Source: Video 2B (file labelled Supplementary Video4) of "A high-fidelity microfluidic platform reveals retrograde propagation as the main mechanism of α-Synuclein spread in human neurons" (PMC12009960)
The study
The authors grow human midbrain dopaminergic neurons in microfluidic devices with two fluidically separated chambers joined by patterned microchannels meant to let axons cross one way only. They add preformed α-synuclein fibrils to one chamber and study how fibrils and α-synuclein pathology travel along and between neurons.

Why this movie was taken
It follows fluorescent fibrils inside the chamber to which they were added directly. The neurons come from AST18 induced pluripotent stem cells, from a patient with an SNCA triplication. Yellow is the ATTO dye on the fibrils (called ATTO-568 in the results, ATTO550 in the methods); the cells themselves carry no label. Single panel, fluorescence only; a companion movie overlays the same field on brightfield. Spinning-disk confocal, 20x water objective, one image every 15 min for 24 h, starting shortly after fibril addition. No clock or scale bar is visible in the frames. Which of the two chambers is shown is not stated.

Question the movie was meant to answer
Where are the labelled fibrils relative to the neurons, and does their position or amount change over a day?

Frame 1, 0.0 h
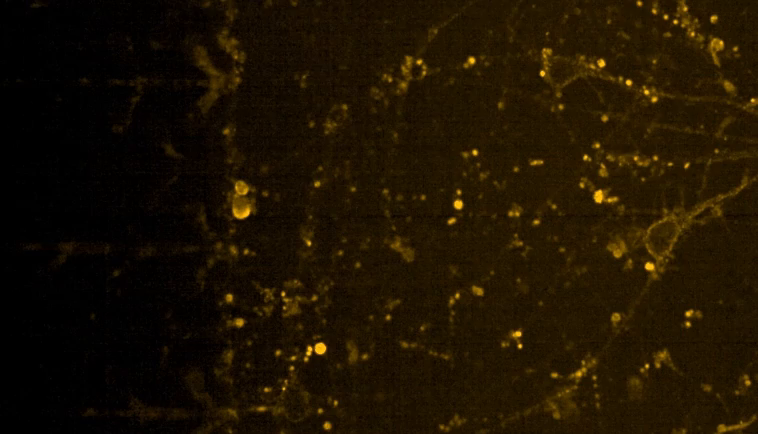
Human midbrain dopaminergic neurons carrying an SNCA triplication are meeting α-synuclein fibrils added to their own chamber. The extra gene copies raise α-synuclein, the substrate that internalised fibrils can template into new aggregates. In other neuronal cultures, fibrils first bind the cell surface, partly through heparan sulphate proteoglycans [PMC5566500], then enter by endocytosis and reach endosomes and lysosomes within hours [PMC5974333]. The movie asks where fibrils sit along these neurons and whether that changes over a day. The ATTO dye reports only the added fibrils, not newly recruited endogenous protein.

Fibrils have already bound the neurons: they outline one cell body as a thin rim around a darker interior and trace its thick process and finer neurites, as expected for early coating of the plasma membrane. Brighter puncta string along neurites; these could be surface clumps, early endosomes or varicosities, which this resolution cannot separate. Large, smooth, round bodies are probably dead-cell remnants or blebs that took up dye-labelled material. The dim haze among the cells may be unbound fibrils in the medium. It falls off at the wall of the microchannels. In the brightfield companion movie, the faint parallel streaks and forked shapes beyond that wall match the channel lumens and their leaf-shaped side pockets. Fibrils have therefore probably spread into the channel mouths or stuck to their walls; labelled axons there may add to the streaks.

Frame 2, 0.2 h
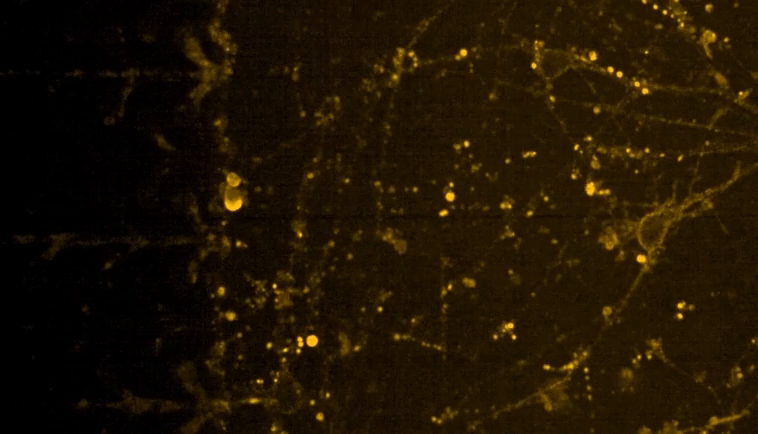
Fibrils remain anchored to the neurons, and more of the neurite network now shows their label. Thin processes that were broken or barely visible, including fine branches near the outlined cell body and strands running toward the channel boundary, can be followed further as beaded lines. Continued binding to the membrane from the medium would do this within 15 minutes, but a small focus change could too: the cell body's rim looks different and its side processes are sharper.

The brighter puncta mostly keep their spacing, including the short beaded chain and the cluster beside the large round body, once the shared shift of the field is discounted. They are therefore probably attached to membrane or held in slow or stationary compartments. Fast axonal cargo could cross this field between images, so its absence cannot be inferred. The channel streaks also look more continuous, but no label can be seen advancing along them.

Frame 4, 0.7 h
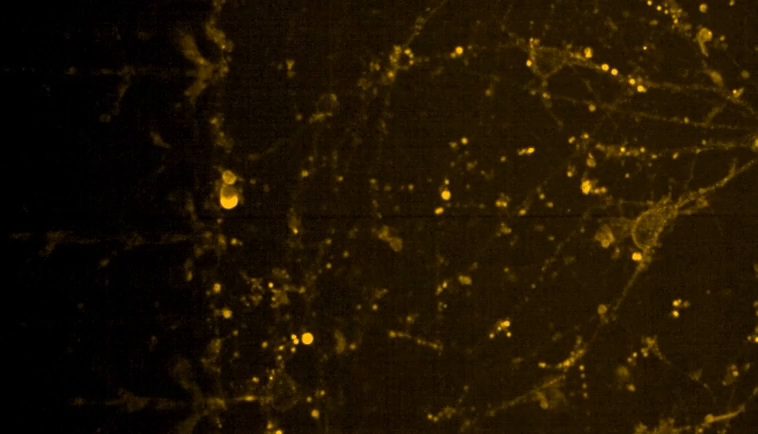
Fibrils stay where they first attached, with no net redistribution over this half hour. Once the whole-field shift is discounted, the short beaded neurite, the small puncta beside the large round body and the clusters along the thick processes keep their order and spacing. That fits fibrils held on membrane or in stationary compartments. Endocytosis could already be under way, since a surface clump and an endosome just beneath it would look alike here.

The outlined neuron now shows stippled label across its face as well as its rim, and a second cell body among the upper neurites is easier to trace. Fibrils may be accumulating on these somata, but a focal plane nearer the cell surface would look the same. Focus is the likelier cause because several faint neurites and the channel streaks have dimmed. This weakens my earlier suggestion that wider neurite labelling reflected new binding. No label visibly advances into the channels.

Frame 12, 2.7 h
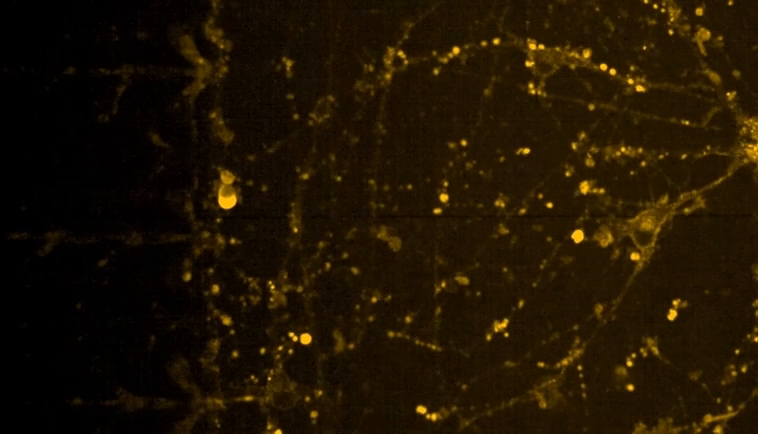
The outlined neuron now carries fibril label inside its outline. A patch off-centre in the soma brightens from about 1.5 to 1.7 h and persists, beside a darker area that may be the nucleus. This fits endocytosed fibrils gathering in perinuclear endosomes and lysosomes, the first hint here of uptake beyond surface coating. The soma also changes shape, however, so label on its upper membrane could contribute, and no endolysosomal marker is present.

Along the arching upper neurite, puncta become brighter and more continuous while existing beads largely hold position, suggesting that fibrils keep accumulating at attached or stationary sites.

At the point where several neurites converge, a heavily labelled cell body or small cluster gradually moves into view, farther than the field drifts. Tension in the neurites may be pulling it. The large round body beside the outlined neuron appears abruptly between 1.0 and 1.5 h and then stays, so it is more likely debris that settled than fibrils built up there. The channel streaks show no clear advance.

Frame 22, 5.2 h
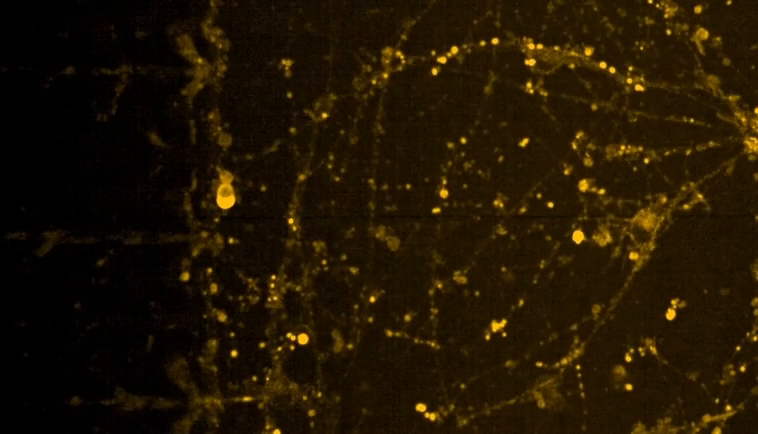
The outlined neuron is probably shifting from surface-coated to punctate fibril label. In its soma the off-centre patch grows into a compact, brighter mass by about 4 to 4.5 h and stays, while the rim becomes harder to follow. The thick process toward the neurite hub changes over the same period from a smooth band into a thinner row of beads. Endocytosis would do this, clearing membrane-bound fibrils into endosomes and lysosomes that collect near the nucleus. Clustering on the surface, swelling of the neurite itself, or a change of focus as the cell moves could look similar.

The labelled hub moves further into view until about 3.5 h, then partly withdraws as its neurites straighten and swing with it. It is therefore shifting back and forth, not being steadily drawn in as I suggested.

Elsewhere, bright beads on the arching neurite keep their order, so fibrils there remain attached or in stationary compartments. The channel streaks show no advance.

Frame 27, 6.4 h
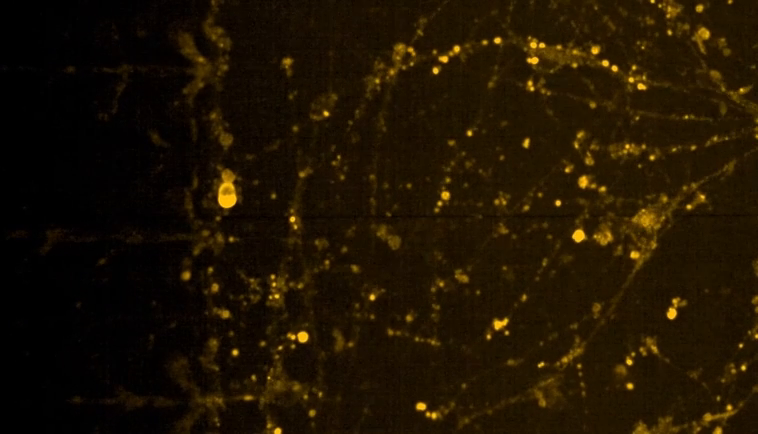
The labelled hub keeps pulling back, and the neurites attached to it are moved with it. The hub slides out of view mostly between 5.2 and 5.9 h, while its neurites lengthen into view and the thick process from the outlined neuron straightens. The far end of the arching neurite, where several strands meet, also shifts toward the hub by more than the field drifts, so tension is probably transmitted through the network. Beads along these neurites keep their order, so most fibril movement here is passive carriage on or in moving processes.

One isolated punctum near the outlined neuron creeps toward that neuron's side of the field throughout the interval. Its pace is far slower than typical fast axonal transport; it is perhaps tethered to an unlabelled neurite being pulled.

The patch in the outlined soma becomes more granular and slightly brighter, but no larger, while the rim stays weak. Fibrils collecting in separate endolysosomes beside the nucleus would look like this, as would clumps on the membrane. No label advances in the channels.

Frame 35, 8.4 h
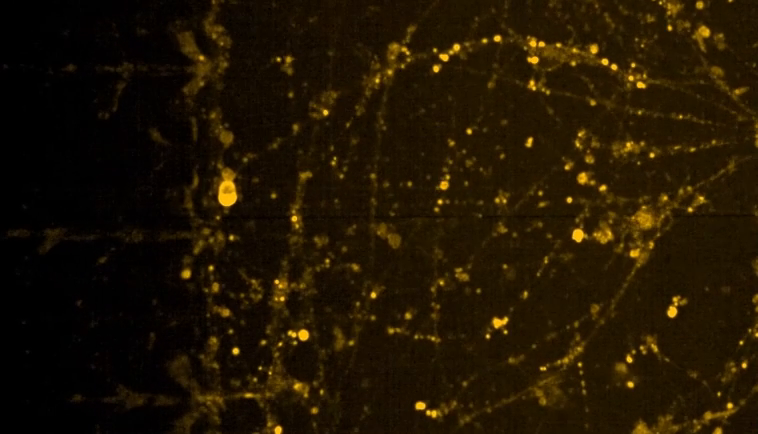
Fibril label along the neurites becomes more visibly punctate, while the neurons largely settle. Through this interval, several strands seen as faint, smooth bands resolve into rows of small beads: the thick process from the outlined soma, the thin branches converging on the hub, and a neurite descending from the arch. Fibrils spread over membrane could be clustering or entering endosomes, but many distant strands sharpen together at the end, so slightly better focus probably explains part of it.

The larger beads on the arching neurite keep their order and spacing, still consistent with attached or slow compartments. One exception is a small cluster on a process near the channel boundary, where the top punctum closes on its neighbours between about 7.7 and 8.2 h. This could be slow organelle movement or local shortening of the neurite.

The hub's withdrawal has largely stopped, suggesting that network tension has eased or balanced. The outlined soma keeps its granular patch, and no label advances in the channels.

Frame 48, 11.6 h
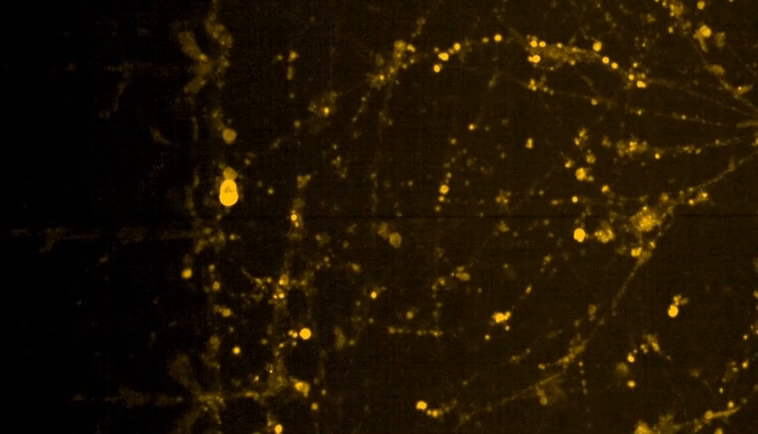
Fibrils keep concentrating inside the outlined soma, although most neurite label stays where it had settled by 8.4 h. The granular patch brightens and tightens: its core gains nearly a tenth while its area shrinks by about as much, and label averaged over the whole soma barely changes. Neurons gathering fibril-loaded endosomes and lysosomes near the nucleus would do this without much net uptake, though no marker confirms the compartment. In neuroblastoma cells, fibril puncta likewise coalesce and enlarge between 4 and 24 h [PMC5566500].

The beads on the arching neurite keep their order, which fits attached material or slow compartments. Many have reached the display's brightness limit, so further gain there would not show.

A new fibril punctum starts to build just inside the channel that lies in line with a process of a neuron at the wall, from about 10.4 h. It grows in place and does not advance, so fibrils are accumulating at one point, perhaps on or in that axon or on the channel wall.

One neurite bundle running to the hub creeps toward it with its cluster and beads, slightly more than the field drifts, and an isolated punctum near the outlined soma drifts the same way. Weak residual tension probably carries them. Fine strands and channel streaks fade together, so focus is the likelier cause, weakening my claim that neurite label was becoming more punctate.

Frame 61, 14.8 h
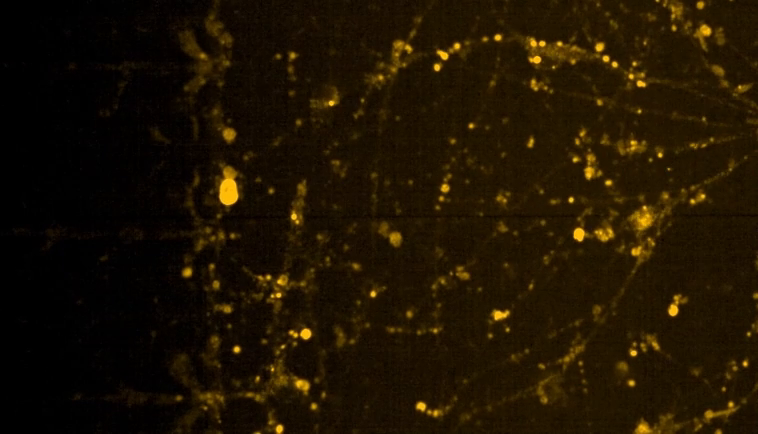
Fibril label goes on concentrating in the outlined soma: its patch core brightens by about another tenth and tightens, while label over the whole soma stays level. That fits endolysosomes gathering near the nucleus with little net uptake; exchange between surface and interior would not show.

The punctum inside the channel mouth also keeps growing in place and roughly doubles in brightness. Fibrils are therefore still arriving at that one point, but none is seen moving along the channel.

A small group of puncta above the outlined neuron slowly tightens. Its largest member and a smaller outlying punctum creep toward a neighbour that shifts only slightly, mostly after about 13 h, while the outlined soma and adjacent large round body barely move. Drift cannot explain this. The puncta may lie on an unlabelled neurite or cell edge that is contracting, or in slow endolysosomes drawing together; fusion cannot be claimed. The isolated punctum below them has stopped creeping toward the hub and slips slightly back, so the pull there has eased.

Beads along the arch keep their order, and hub neurites shift only slightly.

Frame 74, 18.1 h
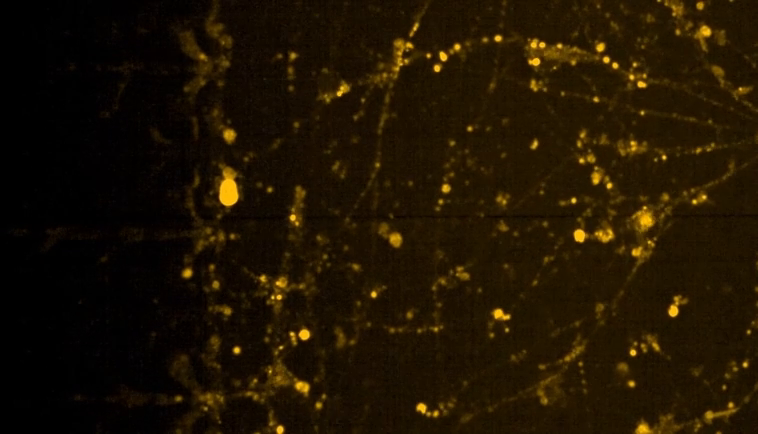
A fibril-labelled process is probably growing into the field, the clearest new event since the hub settled. Label first brightens on a strand just beyond the left end of the arch at about 15.3 to 15.8 h, passes that junction, and appears below it by 16.6 to 16.8 h, running along a thick neurite already there in brightfield. At about 17.3 h it leaves that neurite and veers toward the channel side, reaching farther by 18.1 h, while faint label remains on the straight path. In the brightfield companion, a thin line appears along the new diagonal at the same time, where none could be followed before. An axon growing along an existing neurite and then leaving it would do this, carrying fibrils on its membrane or in its vesicles. That makes labelling of an old neurite less likely, though a fine one swinging into focus is not excluded.

Beside this junction, label on a granular body changes from a dim patch with one bright punctum to a crescent by about 15.3 h, then swings to the side facing the arch by 17 h. Brightfield shows a cluster of grains there, so it may be a cell or a cell remnant being pulled.

The outlined soma's patch continues to brighten slowly, as does the fixed punctum in the channel mouth. Arch beads persist, and no label advances along the channels.

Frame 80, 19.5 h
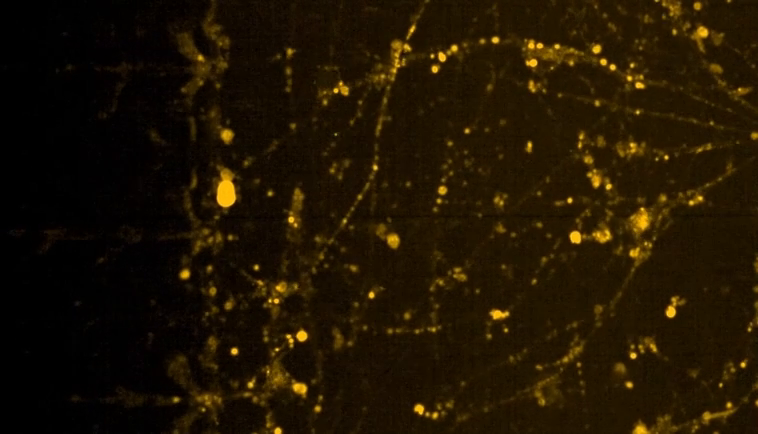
The fibril-labelled process below the left end of the arch keeps lengthening toward the star-shaped cluster where neurites cross near the channel boundary, which favours real outgrowth. Its upper part and bend hold their course. Its labelled front reaches progressively farther along the diagonal, close to the cluster by about 19.0 h, and the whole strand then brightens by 19.5 h. From bend to cluster it advances about one and a half soma lengths per hour; if that soma is 15 to 20 µm long, this is a few tens of micrometres per hour, a plausible pace for a growing axon and far slower than fast transport. The brightfield line along the same path is at its clearest over this interval, so the label probably marks a new process and not an old one becoming coated. Fibrils on the membrane or in endosomes could be carried forward, with label filling in behind. No growth cone can be identified, and contact with the cluster is unproven.

At that cluster, one punctum separates from a short side branch by about 18.6 h and then stays close by, perhaps a brief organelle movement. Beside the arch, the elongated label breaks into distinct puncta, so it was not a lasting merger.

Arch beads, the outlined soma's bright patch and the fixed channel punctum persist, and no label advances along the channels.

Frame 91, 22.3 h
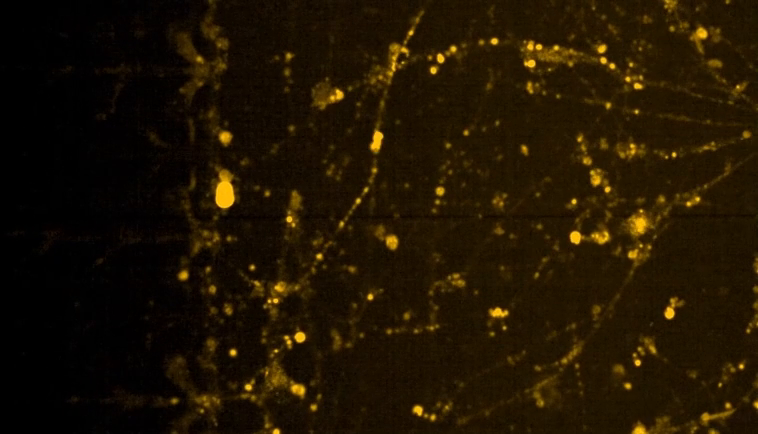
A compact body of fibril label builds up on or against the process below the left end of the arch. That stretch is only finely beaded at 20.8 h. A bright spot appears there by 21.0 h, sits slightly to one side of the process at 21.3 h, then enlarges over the neurite into an elongated, two-lobed mass by 22.3 h. In brightfield at 21.3 h the thick neurite runs straight past it without an obvious swelling. That favours a fibril clump or cell fragment caught on the outside, which then gathers more labelled material. Fibril-loaded endolysosomes stalling in a varicosity remain possible. Label just above and below does not fall as the mass grows, so no source along the neurite is seen.

The process itself follows a fixed course after about 20 h, its tip region staying beside the star-shaped cluster. Extension has therefore probably stopped or become undetectable; contact remains unproven.

Beside the arch, the separate puncta give way by 20.0 h to a diffuse patch with bright label on its arch-facing side, which persists. Movement of the granular body or focus could explain this return.

The outlined soma's patch remains slightly brighter than at 19.5 h, and the arch beads persist. The punctum in the channel mouth stays fixed, and no label advances along the channels.

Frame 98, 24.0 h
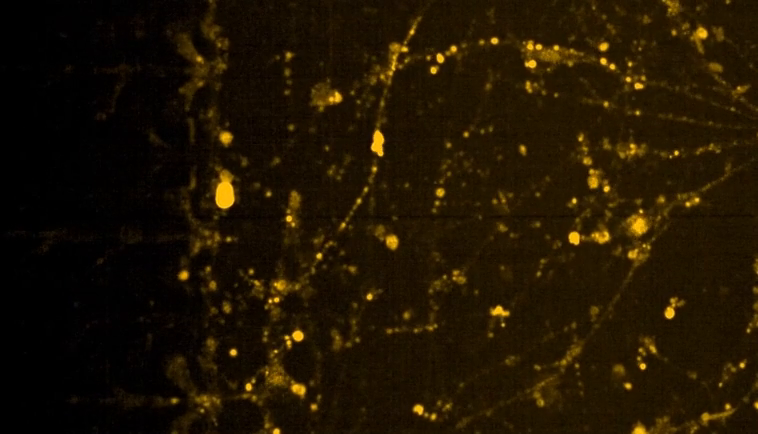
The compact fibril-labelled body below the left end of the arch keeps enlarging until about 23.3 h, by roughly two-thirds in bright area, then stops while its parts rearrange. Its two lobes first broaden into a block, then by 23.3 h form a tapered top over a wider base, and by 24.0 h a narrower stack with a small lower lobe. This suggests several units packed together: a loose clump or dying fragment held on the neurite would shift like this, and endolysosomes jammed in a varicosity could too. Its brightness is saturated, so only its size can be judged; the beads on either side remain.

Elsewhere, the beaded process holds position. On the arch most beads are where they were early on, but one has crept about half a soma length toward the hub over the day and now lies beside its neighbour, so a few fibril-bearing compartments do move slowly. One bead on a neurite near the hub is gone from view at the end; it could have moved toward the hub or out of focus.

Over the day, fibrils on neurites mostly stayed near where they first attached. In the outlined soma the rim weakened while an interior patch brightened almost to the end, as expected for uptake and gathering near the nucleus. Debris also gained label. One punctum built up just inside a channel, but nothing visibly advanced along the channels; 15-minute sampling cannot exclude fast transport.

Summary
Human SNCA-triplication dopaminergic neurons capture added α-synuclein fibrils on their membranes. In other neuronal cultures, endocytosis then carries fibrils to endosomes and lysosomes [PMC5974333], where some may seed endogenous α-synuclein; the dye cannot report that seeding. Here, fibrils already rimmed a cell body and traced neurites at 0 h. From about 1.5 h that soma gained an off-centre patch, which kept brightening and tightening almost to 24 h as the rim faded. Label over the whole soma levelled off by about 5 h, so fibrils were mainly being concentrated, consistent with perinuclear endolysosomes, although surface clumps could contribute. Beads along the arching neurite brightened by 2.7 h and mostly kept their places, suggesting attached or slow compartments. A labelled hub entered view, then withdrew by about 6–7 h, moving its neurites and their fibrils, probably under tension. From about 10.4 h a punctum built up just inside one channel. Between about 15.5 and 20 h, a labelled process grew in past the left end of the arch, and from 21.0 h a compact labelled body built up on it.

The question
The movie answers this partly. Fibrils lie along neurites, on or in cell bodies, on debris and in the channel mouths. Their positions on neurites change little: most sites seen at 2.7 h persist at 24.0 h. Amount changes differently by place. Arch beads rise early and then reach the display's brightness limit; the outlined soma shifts label from rim to interior over the whole day; debris keeps gaining label. Local exceptions are the late process, its compact body and the fixed channel punctum. No label visibly advances along the channels. Their diffuse streaks fill lumens and side pockets and are fainter from about 11 h, perhaps through focus. Surface and internal fibrils cannot be fully separated, total amount cannot be read from saturated signal, and 15-minute sampling misses fast transport. The brightfield companion shows the neurites but not whether the cells are healthy.

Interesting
First, the late process is probably an axon growing while carrying fibrils (about 15.5–20 h). It advances about one and a half soma lengths per hour, and a new brightfield line appears along its path. If so, heavy exposure does not immediately stop growth. Confidence is fairly high for growth and low for where its fibrils sit. A membrane or tubulin reporter, imaged every minute, would decide.

Second, the compact body (21.0–24.0 h) first sits slightly beside a neurite with no obvious swelling, so a fibril clump or cell fragment caught on the surface is likelier than endolysosomes stalled in a varicosity. Confidence is low to moderate. LAMP1 and mitochondrial reporters, surface-dye quenching and correlative electron microscopy could separate these.

Third, debris may compete with living neurons for fibrils. A large round body at the channel boundary goes from shaded to almost uniformly bright by about 12–16 h, and a smaller body beside it, not saturated on average, brightens nearly fourfold over the day. The brightening is clear, the sink interpretation uncertain. A viability dye, z-stacks and comparison with labelled monomer or dye alone would test it.

